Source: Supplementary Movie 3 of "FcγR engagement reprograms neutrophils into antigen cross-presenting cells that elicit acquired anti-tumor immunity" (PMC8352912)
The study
The authors treat mouse and human neutrophils with antibody–antigen immune complexes, or with an antibody–antigen conjugate, that bind their Fcγ receptors, and test how the cells respond.

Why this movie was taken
To follow individual living cells over time rather than compare separate samples. Neutrophils purified from the peripheral blood of CD11c-YFP reporter mice were held in a microfluidic trap plate at 37 °C and stimulated for 1.5 h with SLE-IC (IgG from lupus patients complexed with ribonucleoprotein), then washed and perfused with medium, without GM-CSF. The printed clock is in hours, with 0 at the start of stimulation; it reads 0.0 h in the first frame and 10.0 h in the last. The channel is also printed and alternates: Cy5 shows SYTO Deep Red, a nucleic acid stain marking the nucleus; YFP reports CD11c, a dendritic cell marker; BF is brightfield. Each time has two Cy5 z-stack images (three at the first), one BF and one YFP, so successive frames may show the same time. The legend says confocal; the methods describe a widefield microscope, 100× objective. No scale bar is visible in the frames seen.

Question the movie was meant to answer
Do nuclear appearance and CD11c-YFP signal in single neutrophils change or stay the same after SLE-IC stimulation, and if they change, when?

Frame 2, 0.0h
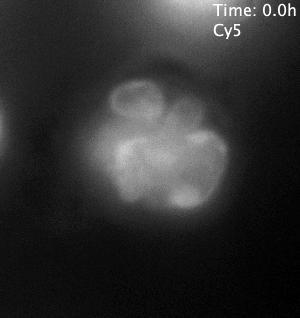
The subject is a mouse blood neutrophil, a short-lived phagocyte whose segmented nucleus, poor in lamin A, can deform as the cell squeezes through tissue. Its Fcγ receptors bind clustered IgG. In other work, such binding signals through ITAMs and Syk to drive uptake of the complexes, oxidant production and sometimes NET release, and RNA carried in with ribonucleoprotein complexes can engage endosomal TLR7/8 (PMC11703909). Here lupus complexes are given for 1.5 h and then washed away, to ask whether one cell keeps its neutrophil identity. CD11c is best known from dendritic cells; neutrophils hold a mostly intracellular pool of the protein (PMC12626831). The reporter follows expression rather than that stored protein, so a rise in YFP would mean new expression, while SYTO shows whether the lobes persist, merge, condense into apoptotic balls or decondense and spill out.

At the start of stimulation the nucleus is still segmented: SYTO outlines several rounded lobes separated by clefts, as expected of a mature neutrophil. Brighter rims and patches within the lobes are probably heterochromatin packed against the envelope and in chromocentres. The DNA stays within sharp lobe borders, with no sign of NET release or of collapse into a single dense body. The haze is probably lobes out of focus, and neighbouring cells lie at the edges. CD11c cannot be judged from this channel.

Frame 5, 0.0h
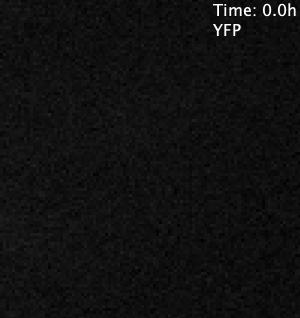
The neutrophil starts with no detectable CD11c reporter: the YFP channel holds only noise and a smooth background gradient, with no cell-shaped signal where the lobed nucleus lies, even when brightened. This fits a cell in which the reporter is off or nearly so, and argues against a YFP-bright dendritic cell having been trapped by mistake. Expression below the camera's detection limit cannot be excluded, nor does a dark reporter rule out CD11c protein already stored in the cell. Receptor binding could not have changed this yet, because a new reporter signal needs transcription, translation and folding of YFP, which usually take an hour or more. A later cell-shaped signal would therefore point to newly made reporter, if it stands out from its own background rather than from a change in display level.

At other depths at this same time, SYTO resolves two large, smooth-edged lobes with a dark gap between them and fainter ones nearby. The lobes' different arrangement reflects focal depth, probably not nuclear remodelling, and strengthens the reading of a segmented, intact nucleus.

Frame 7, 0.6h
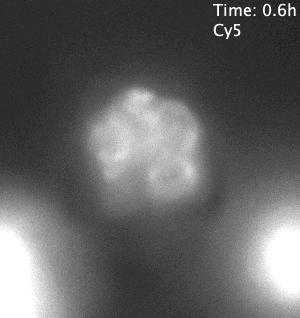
The neutrophil is about 0.6 h into stimulation, with lupus complexes still present, and it has stayed whole and rounded. Brightfield shows a continuous cell border around granular cytoplasm, and SYTO remains within a lobed nucleus. Several refractile bodies touch the cell surface. Similar bodies were already attached at 0.0 h, so at least some are probably platelets, debris or small blebs rather than material gathered during stimulation; clumped immune complexes held by Fcγ receptors remain possible, and uptake is not visible.

The lobes now sit closer together, with bright patches at their edges and a cleft still open between the lower ones. Cytoskeletal rearrangement after receptor engagement could pack them this way, but rotation or a different focal plane could too, so this is not yet evidence of lobe fusion. DNA is neither spilling out nor collapsing into dense balls, which argues against NET release or late apoptosis so far. The neighbours' much stronger SYTO signal may reflect condensed chromatin or greater dye entry in damaged cells, though overlapping nuclei remain possible.

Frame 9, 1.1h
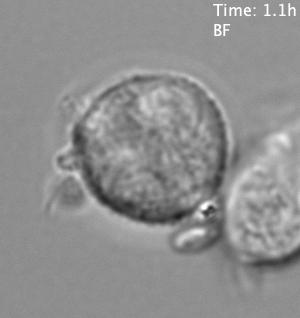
About 1.1 h in, with the complexes still present, the neutrophil remains intact and has not polarised. Brightfield shows a continuous, rounded border around granular cytoplasm, without a leading lamellipod or trailing uropod. Fcγ receptor signalling can remodel cortical actin, but no spreading or phagocytic cup is visible here. A small knob on one side could be a bleb or attached material, and it is too isolated to suggest the widespread blebbing of apoptosis. Refractile bodies remain outside, wedged between this cell and its neighbour, so their uptake is still not shown.

CD11c-YFP was still undetectable at 0.6 h, which is expected even if induction had begun, given the time needed to make and mature the reporter. The SYTO-bright neighbour has a mottled interior but a largely continuous outline. It has not obviously burst, although brightfield cannot exclude a leaky membrane. Nuclear shape at 1.1 h cannot be judged from brightfield alone.

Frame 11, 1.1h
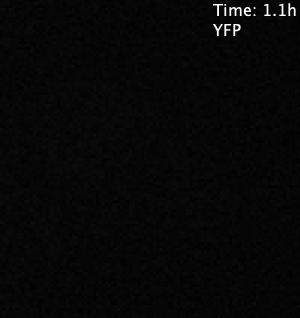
The neutrophil still makes no clearly detectable CD11c reporter at about 1.1 h, while its nucleus looks less divided. The YFP channel is essentially noise; even brightened, any slight lightening over the cell is too weak to separate from background or flavin autofluorescence. Transcription could already have begun, since YFP must be translated and mature before it shines. The SYTO-bright neighbour is also YFP-negative, so its strong nuclear signal does not mark it as a CD11c-expressing cell.

SYTO now shows a broad, nearly continuous nuclear mass with bright patches, probably heterochromatin, and an indentation facing the neighbour. The lobes may be packing together or beginning to lose their constrictions, but lobes overlapping in depth would look the same, so fusion is not established. The DNA keeps a bounded outline within an intact cell, which still argues against NET release and apoptotic condensation.

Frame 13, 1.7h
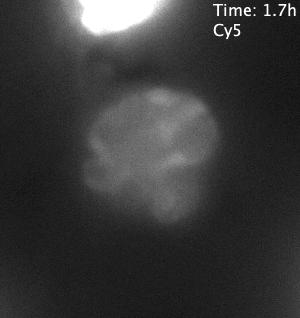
The neutrophil has just passed the end of stimulation, and its nucleus is partly consolidated rather than fully merged. SYTO shows one broad mass with two blunt lobes still projecting from it across a shallow notch. The stained area now reaches almost across the cell's brightfield outline, so the nucleus may be spreading or its chromatin loosening, though flattening of the cell or lobes overlapping in depth could give the same view. Distinct heterochromatin-like patches and a bounded edge argue against advanced NET-type decondensation, and the smooth cell border against apoptosis.

Small bodies still cling to the surface after the scheduled wash, so they are probably firmly attached. They lack strong SYTO, making DNA-rich fragments unlikely, but do not reveal whether they are complexes, platelets or blebs.

The neighbour now bears thin-walled, SYTO-poor protrusions resembling membrane blebs. With its intense nuclear stain, this favours a damaged or dying cell.

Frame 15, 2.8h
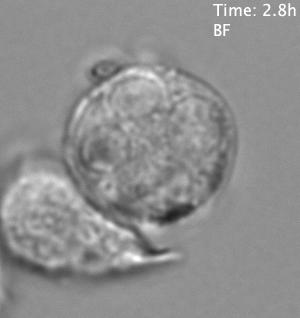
The neutrophil is still CD11c-negative at 1.7 h, with YFP showing no cell-shaped signal, so the apparent packing of its lobes comes before any detectable reporter. About an hour after the complexes were due to be washed out, the cell remains whole and non-polarised, but its outline is about a tenth wider than at 1.7 h. Brightfield shows a round, smooth border, now with a clear rim around the granular interior. The rim could be granule-free cortical cytoplasm, and the widening could be flattening onto the floor of the trap, or together they could mean early swelling that lifts the membrane. Several rounded, smooth-edged compartments lie inside; they may be nuclear lobes or large vacuoles, perhaps holding ingested material, and only SYTO can tell which. If they are lobes, the nucleus has not fully merged.

A granular cell now presses against the neutrophil and tapers to a thin process, like a migrating neutrophil's uropod, though stretching by flow would look similar. It may be the SYTO-bright neighbour reshaped or a new arrival; brightfield cannot say. One small body still clings to the neutrophil's surface.

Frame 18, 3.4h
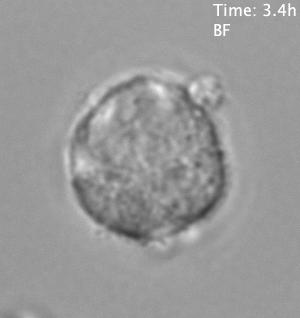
The neutrophil still has a lobed nucleus and no detectable CD11c reporter at 2.8 h. SYTO fills the rounded compartments seen in brightfield, so they are nuclear lobes rather than vacuoles, joined to or overlapping a broad, bounded mass. The more continuous nucleus at 1.1–1.7 h was therefore probably due at least partly to lobe packing or viewing angle, not completed fusion. YFP remains at noise. The tapered neighbour is saturated with SYTO, so it probably is the earlier bright cell in a new shape, although the dye alone does not prove identity.

By 3.4 h the neutrophil is still whole and non-polarised, and the clear rim is no longer evident, which argues against progressive swelling. Its lobes cannot be made out through the granular cytoplasm, but a shift in focus could hide them. A granular knob and small irregularities at the surface could be blebs, ruffles or attached material. The neighbour has gone, perhaps carried off by flow or by its own movement.

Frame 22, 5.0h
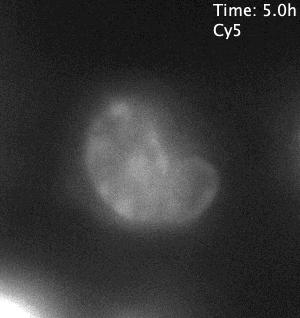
The neutrophil's nucleus now looks less segmented, moving from separate lobes toward a notched, kidney-like form. At 3.4 h SYTO still showed a large lobe abutting a smaller one, with a third out of focus; by 5.0 h the smaller lobe joins the main mass across a broad base, leaving a notch on one side. The constriction may be widening as the envelope and chromatin remodel. However, a bright edge running inward from the notch could be a fold or two overlapping lobes. The surface knob now sits on the opposite side, which, if it is the same body, suggests the cell rotated, so fusion remains unproven.

The cell looks alive: its border is continuous but finely ruffled, probably by cortical actin. Chromatin keeps discrete patches within a bounded nucleus, against NET release or apoptotic condensation. A nearby cell is far brighter with SYTO, as dying cells often are. These channels do not report CD11c.

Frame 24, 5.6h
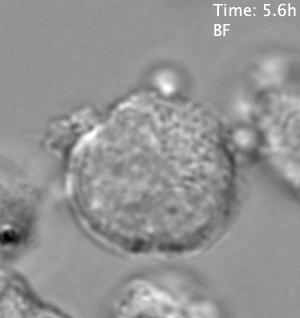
The neutrophil still makes no detectable CD11c reporter at 5.0 h, with YFP at noise level about 3.5 h after the scheduled wash. Any nuclear consolidation up to then has therefore run ahead of visible CD11c expression, although transcripts or weak YFP would be missed.

By 5.6 h the cell remains rounded, non-polarised and densely granular. Its granules crowd the side where the nucleus was notched at 5.0 h, while smoother contents fill the area SYTO had outlined. A faint internal edge matches the border beside that notch, so the nucleus has probably kept its place and indented form. The concavity probably holds granule-rich cytoplasm, and perhaps the centrosome, as in other leukocytes. The many remaining granules argue against wholesale degranulation.

A lumpy knob and a round refractile body touch the surface; either could be a bleb or attached material. The main border stays continuous, without the widespread blebbing of apoptosis.

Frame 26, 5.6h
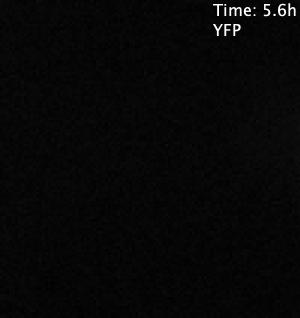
The followed neutrophil still shows no CD11c reporter about 4 h after the scheduled wash, while its nucleus stays consolidated but not round. SYTO outlines a broad, bent band running across the cell, with a rounded lobe at one end and a shallow waist between. The granule-rich area seen in brightfield lies beside that waist, supporting the indented shape, although the other end is dim and may be a lobe at another depth, so fusion remains unproven.

The neighbour on the granule-rich side gives a faint, localised YFP glow where its SYTO-stained body lies, visible only after brightening. It may be starting to express CD11c, but autofluorescence or a cell that was already positive is also possible. The saturated SYTO neighbour shows no YFP, so dye bleed-through is unlikely. A SYTO-bright body near that neighbour overlaps the followed cell's margin; it may be a fragment of the dying cell, attached or merely overlying, and engulfment is not shown.

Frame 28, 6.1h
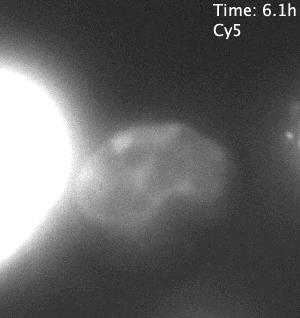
The neutrophil's nucleus now reads as one broad, kidney-shaped body, the best evidence so far that its lobes are merging. SYTO runs without a dark gap from one end to the other, with a single notch, and brightfield at the same time shows a matching smooth border, probably the nuclear envelope, with granules packed into the concavity. Agreement between two contrasts makes a focus artefact less likely. Still, a faint internal ridge could be a fold or two overlapping lobes, so complete fusion is not shown. Chromatin is mostly even with a few bright edge patches, and stays bounded.

The cell remains rounded and granular, with short surface projections, probably actin-supported microvilli or filopodia, and several attached refractile bodies. It is not blebbing widely.

The saturated neighbour has a pale, balloon-like outline beside a dark, condensed body, supporting death. A clear gap separates it from the followed cell, so SYTO between them is probably glare, and there is no sign of engulfment. CD11c is not reported here.

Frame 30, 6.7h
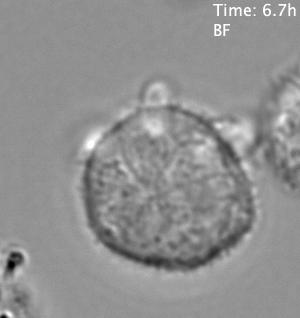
The neutrophil still has no detectable CD11c reporter at 6.1 h, with only noise in YFP where SYTO showed the kidney-shaped nucleus. The nuclear change therefore still precedes any visible CD11c expression, about 4.6 h after the scheduled wash.

By 6.7 h the cell remains whole, rounded and non-polarised. Its border is continuous and its granules abundant, which argues against lysis and widespread apoptotic blebbing. The single notched outline is no longer clear: faint edges converge toward the cell centre around a finer-textured wedge, perhaps a nuclear lobe or fold seen after the cell turned or the focus shifted. Brightfield cannot decide, so complete lobe fusion remains open.

A ring-like body sits on the surface, and a refractile spot lies just within the outline beneath it. The spot could be an ingested particle, a vacuole or material overlying the cell, so uptake is not shown. A lumpy body also lies between this cell and its granular neighbour, without clear membrane continuity.

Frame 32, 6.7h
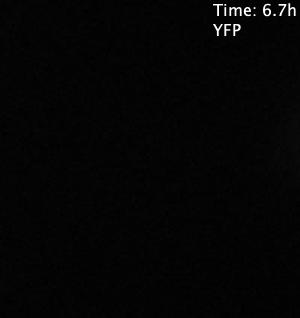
The followed neutrophil still makes no detectable CD11c reporter about 5.2 h after the scheduled wash, while its nucleus stays consolidated. SYTO shows a broad, bounded mass filling much of the cell on the side toward the granular neighbour, with bright patches along that edge, probably heterochromatin at the envelope. A dimmer shoulder of stain overlies the fine-textured wedge seen in brightfield, so the wedge is probably a nuclear lobe or fold at another depth. A faint internal ridge separates it from the main mass, so complete fusion remains unproven. The chromatin has neither spilled out nor condensed into apoptotic balls.

The granular neighbour, by contrast, gives a faint YFP glow after brightening, confined to its cell body, as a similarly placed neighbour did at 5.6 h. The followed cell, also granular, is dark in the same exposure, which makes ordinary granule autofluorescence less likely, and the saturated SYTO cell is YFP-dark, arguing against bleed-through. The neighbour may therefore express CD11c, but whether stimulation switched it on is unclear.

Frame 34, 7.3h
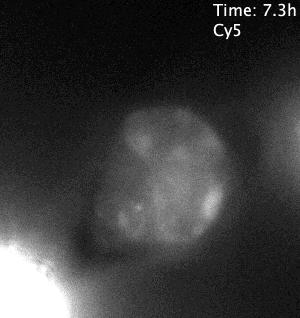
The neutrophil is keeping a broad, indented nucleus 5.8 h after the scheduled wash, rather than returning to well-separated lobes. SYTO shows a continuous main mass with a rounded shoulder at one end and a smaller, mottled lobe at the other, set off by a faint cleft. The stain is much weaker in the recess between them, where brightfield shows dense granules, so the concavity is probably still filled with cytoplasm. The remaining cleft means that the lobes have at most partly merged, or still overlap in depth.

One edge patch is now particularly bright, just inside a thick, dark stretch of the cell border. It is probably heterochromatin at the envelope or a fold seen edge-on; attached nucleic acid-bearing material is less likely but possible. The nucleus otherwise stays bounded within a round, granular, intact cell, with no sign of NET release or apoptotic condensation. CD11c-YFP was undetectable at 6.7 h and is not reported here.

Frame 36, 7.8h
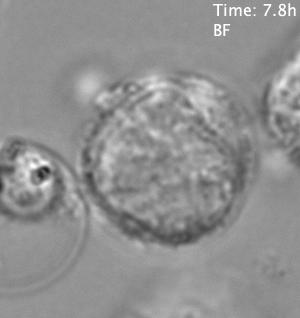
The neutrophil has still not switched on detectable CD11c: YFP at 7.3 h is noise over the cell, though SYTO showed its broad nucleus at the same time. Reporter output therefore still lags behind nuclear consolidation, about 5.8 h after the scheduled wash.

By 7.8 h the cell is round and non-polarised, with a ruffled border and no widespread blebbing. A curved internal edge now separates a large, finely mottled interior from a cap of coarser, granular material under the membrane. That edge may be the nuclear envelope, with cytoplasm and granules pushed to one side by an enlarged, rounded nucleus. A fold or an overlying cell margin could look similar, so the next SYTO image must decide. Surface-attached material persists.

The dying neighbour has a large, nearly empty membrane balloon beside a compact body holding a dark inclusion. This suggests osmotic swelling, as in necrosis; its thin outline comes close to the followed cell, but engulfment is not visible.

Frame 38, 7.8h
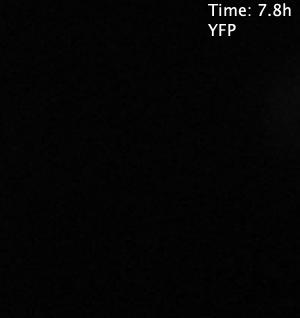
The neutrophil's nucleus now looks close to a single rounded body, yet the cell still makes no detectable CD11c reporter. SYTO fills most of the cell up to a border that roughly follows the curved edge seen in brightfield, and the granular cap outside it is SYTO-poor. That edge is therefore probably the nuclear envelope, with granules displaced to one side. A dark slit near the dying neighbour could be a remaining cleft or fold, and glare there hides the margin, so complete fusion is unproven.

The chromatin looks smoother, with a few bright patches at the edge. Loosening could enlarge the nucleus during either reprogramming or early NET formation, but the bounded DNA shows no release; flattening is also possible.

YFP stays at noise over this cell about 6.3 h after the scheduled wash. The granular neighbour glows after brightening while the SYTO-saturated cell stays dark, again consistent with CD11c expression in the neighbour rather than dye bleed-through, though its starting level is unknown.

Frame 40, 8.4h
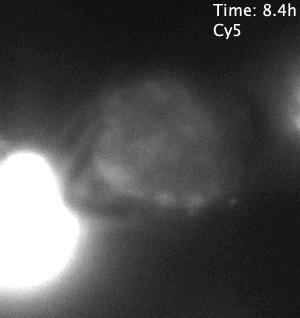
The neutrophil's nucleus has kept its consolidated form about 6.9 h after the scheduled wash and looks rounder than the kidney shape of 6.1 h. SYTO fills one broad body without a dark gap across it, and its border away from the dying neighbour matches a curved edge in brightfield, probably the nuclear envelope. That edge hooks inward at one end, so a fold or the remains of a cleft may persist, and overlapping lobes are not excluded.

Most chromatin is diffuse, with bright patches along one margin, probably heterochromatin at the envelope. A tiny SYTO dot lies apart from the nucleus but within the cell outline; it could be ingested nucleic acid, a nuclear fragment or surface material. The continuous cell border and abundant granules argue against lysis or advanced NET release.

The dying neighbour now has nested, nearly clear compartments inside a thin balloon, supporting necrotic swelling. A gap separates it from the neutrophil, so the dark slit noted at 7.8 h may have been peripheral cytoplasm or this gap. CD11c at 8.4 h is not reported here.

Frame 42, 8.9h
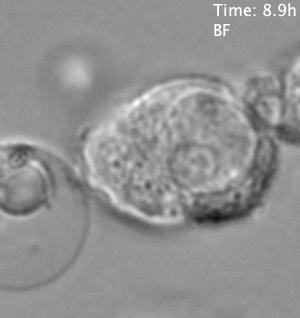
The neutrophil has become asymmetric: granules crowd the tapered end facing the dying neighbour, and a large rounded compartment sits at the opposite side. Its smooth border and finer texture suggest the nucleus, now off-centre, as cytoskeletal forces could arrange it. Yet it looks smaller and farther from the dying cell than the SYTO-stained body at 8.4 h, so a turned nucleus, a large vacuole or an overlapping cell remain possible. Inside it, a ring-like structure could be a residual lobe, a nucleolus or an overlying vesicle; complete lobe fusion is therefore still unproven.

A dark, granular crescent wraps the rounded end, perhaps a ruffled cortical rim or another cell's margin. The taper is new but lacks a clear lamellipod or uropod, so migration is not shown. The dying cell's balloon now meets the neutrophil's edge without visible engulfment.

CD11c-YFP was still undetectable at 8.4 h, about 6.9 h after the scheduled wash, so nuclear consolidation continues to precede any visible reporter.

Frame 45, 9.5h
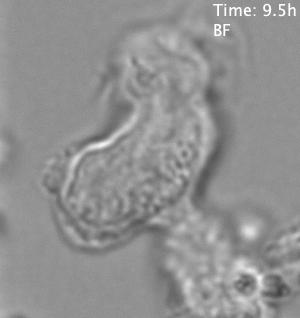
The neutrophil has given up its rounded form and become strongly elongated within about 0.6 h, the largest shape change so far. One end narrows into a folded, granule-poor part, with a fine projection beside it like a filopod or retraction fibre. That end could be an actin-driven lamella, or a thinned region into which the nucleus has been drawn; brightfield cannot say. Granules line one side of the bulky body. Stretching by flow or adhesion to the granular cell touching it could contribute, and migration is not shown. The dying neighbour is out of view, so identity rests on the movie's tracking.

At 8.9 h, SYTO weakly filled the large rounded compartment, supporting a nucleus there rather than a vacuole, but the stain ran past its border, so a lobe or fold may have lain beneath. Several bright dots in the granular end could be ingested nucleic acid, dye in organelles or nuclear fragments. Brightfield at 9.5 h suggests a large, finely textured nucleus in the body, but cannot prove fusion.

CD11c-YFP was still undetectable at 8.9 h, so no reporter was visible shortly before this elongated shape appeared.

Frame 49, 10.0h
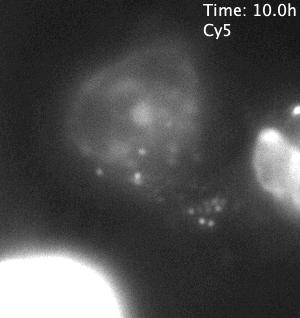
Within half an hour the neutrophil has rounded up again, so its elongated shape was short-lived. At 9.5 h SYTO filled a bent body that followed the cell and ran as a dimmer, rounded part into the granule-poor end, with a slight waist between. The nucleus, easily deformed in a neutrophil, was therefore probably stretched along with the cell, although a second lobe lying there or dye on cytoplasmic RNA would look similar.

By 10.0 h SYTO again fills most of the cell without a dividing cleft, about 8.5 h after the scheduled wash, leaving the granular end poorly stained. The bright central body could be a chromocentre or an RNA-rich nucleolus. Loosened chromatin may explain the weak, diffuse stain; early NET-type decondensation or cell flattening could too, but no DNA is spilling out. An overlapping lobe remains possible. Thin folded membrane sheets persist without SYTO.

Bright dots gather at the granular end and in the granular cell touching it, favouring nucleic acid or dye in organelles over nuclear fragments. CD11c-YFP was still undetectable over the cell at 9.5 h, about 8 h after the wash, so the nuclear change and the brief elongation both came before any visible reporter.

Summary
Neutrophil Fcγ receptors bind clustered IgG; in other work, ITAM–Syk signalling then drives uptake, oxidants and sometimes NETs, while RNA in the complexes can engage TLR7/8. Here, one mouse neutrophil began with separate SYTO-stained lobes (0.0 h). The lobes looked packed at 1.1–1.7 h but were distinct again at 2.8–3.4 h, so the early change was probably packing or viewing angle. The cell outline was about a tenth wider by 2.8 h. From 5.0 h the nucleus became notched, was kidney-shaped by 6.1 h, and was close to a single body at 7.8–8.4 h. The cell elongated briefly at 9.5 h, its nucleus bending with it, then rounded up by 10.0 h. CD11c-YFP was undetectable through 9.5 h. The notes end at 10.0 h, but the recording runs to 23.9 h: a cell-shaped YFP signal is perhaps just visible at 10.0 h, clear by 10.5 h, and rises strongly until about 16–18 h, staying bright to the end. DNA neither spilled out nor condensed into apoptotic balls, and the cell lasted about 22 h after the scheduled wash without GM-CSF, while a SYTO-bright neighbour ballooned and probably died.

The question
Both features changed, the nucleus first. Lobes gave way to a notched form from 5.0 h and a nearly single body from 7.8 h, hours before YFP appeared at about 10–10.5 h. This order suggests that nuclear remodelling does not wait for detectable CD11c expression. From 13.9 to 17.3 h a smooth oval body was often clear in SYTO and brightfield, but folded or multilobed views returned from 18.4 h, so permanent rounding is unproven. YFP rose several-fold against its own background, so display changes alone cannot explain it, though the exact gain is uncertain. Identity depends on the movie's tracking, especially between 10.5 and 11.7 h, when the cell next appears against the trap wall. With one cell and no unstimulated control, the movie does not show that SLE-IC caused the changes.

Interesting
SYTO dots appeared apart from the nucleus, one at 8.4 h and several from 8.9 h, and persisted as YFP rose. In the study's day-2 stills, mononuclear cells also carry cytoplasmic dots. They may be endosomes holding complex-derived RNA, mitochondrial DNA or dye in lysosomes (low confidence as to which). Label the complexes, LAMP1 and mitochondria, and add RNase.

The nucleus looked dimmer and diffuse by 10.0 h, with one bright central body. In the day-2 stills, mononuclear cells also stain more weakly than lobed ones. Chromatin may loosen and a nucleolus enlarge as transcription restarts, but bleaching, display scaling or flattening could contribute (low to moderate confidence). Stain fibrillarin and citrullinated histone H3, and measure nuclear volume.

A granular neighbour glowed faintly in YFP from about 5.0 h, five hours before the followed cell, while a dying cell stayed dark. Differences in complex dose, cell age or starting identity could explain this (confident in the divergence, not its cause). Track many cells with labelled complexes, Ly6G and a viability dye, from before stimulation, alongside unstimulated controls.

